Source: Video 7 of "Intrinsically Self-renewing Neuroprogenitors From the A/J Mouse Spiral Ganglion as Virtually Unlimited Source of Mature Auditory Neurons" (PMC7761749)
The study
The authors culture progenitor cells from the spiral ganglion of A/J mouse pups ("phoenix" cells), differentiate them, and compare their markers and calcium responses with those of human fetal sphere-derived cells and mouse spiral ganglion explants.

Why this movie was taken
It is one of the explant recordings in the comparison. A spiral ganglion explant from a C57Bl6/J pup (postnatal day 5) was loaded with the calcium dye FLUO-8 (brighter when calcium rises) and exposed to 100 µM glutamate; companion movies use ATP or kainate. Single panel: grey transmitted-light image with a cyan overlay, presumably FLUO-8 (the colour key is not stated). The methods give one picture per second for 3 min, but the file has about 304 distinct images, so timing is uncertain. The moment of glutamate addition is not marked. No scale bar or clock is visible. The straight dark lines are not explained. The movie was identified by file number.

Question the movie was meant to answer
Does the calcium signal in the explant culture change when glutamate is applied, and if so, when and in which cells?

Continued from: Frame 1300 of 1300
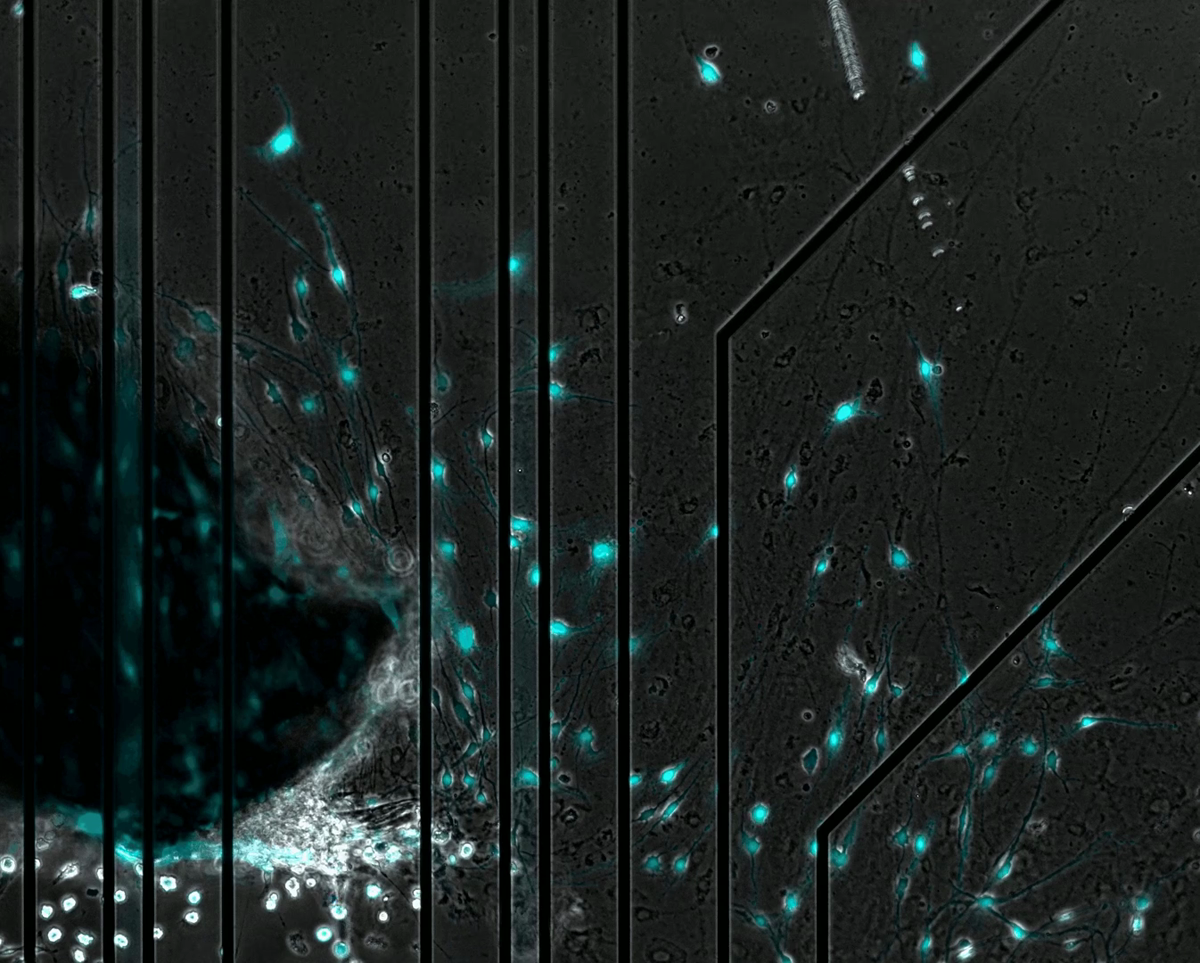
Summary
Spiral ganglion neurons receive glutamate from hair cells, through receptors that depolarise them and let calcium in; surrounding glia can also raise calcium. Here an explant core and its unlabelled outgrowth carried little presumed FLUO-8 signal through frame 250, apart from one elongated cell that rose early. The bath seems disturbed at about 251. From 301 signal rose at the explant rim, which levelled off, and then in the outgrowth, where it kept climbing: about 10% of 202 measured cells and processes were above baseline at 301, 73% of intact ones by 401 and over 90% by 501.

On this slow rise, single cells surged, rounded or swelled, lost dye and collapsed in place, first between 351 and 401 and then at different times until 1300. About 111 of the 202 were lost, most at 651. The process-bearing cell above the core rose from 301, reached the display limit at 751 and kept its body to the end, but its processes broke and shortened. The file shows only 27 images, each held for about 50 frames, so neither speed nor synchrony is known.

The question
Partly. The calcium signal does change: it rises from 301 in nearly all outgrowth cells and at the explant rim, then surges separately in many. Comparing frames 247, 346, 445 and 745 shows this best. Onset after a bath disturbance fits glutamate, and 100 µM glutamate is known to raise calcium in isolated spiral ganglion neurons [PMC13162952], but addition is unmarked and there is no vehicle control. Responders include compact, branched and spindle-shaped cells, so neurons cannot be separated from glia. Very few cells fall back while keeping their shape, so a reversible, receptor-driven transient is not shown.

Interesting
First, the rise has two phases, a shared slow climb and an abrupt surge that is usually followed by dye loss within one or two images. This resembles delayed calcium deregulation in cortical neurons under 100 µM glutamate, whose timing also varies from cell to cell [PMC9313431]. I am confident of the pattern, not the cause. Ratiometric calcium, mitochondrial and membrane-integrity dyes with later neuronal and glial staining would test it.

Second, loss is regional: 21 of 25 measured sites in the far upper outgrowth were lost, against 27 of 69 near the explant and 25 of 53 in the far lower outgrowth. Distance alone does not explain this, so cell density, cell type, light or drug may matter. My confidence is moderate, from one culture.

Third, the companion ATP explant brightened widely and partly recovered while its cells kept their outlines, and the kainate explant lit few cells without obvious lysis. Imaging alone therefore does not always kill such cultures, but these are different dishes with unknown light doses and durations. Receptor blockers, calcium-free medium and dye-free or low-light controls, with true timestamps, would separate glutamate toxicity from general injury.

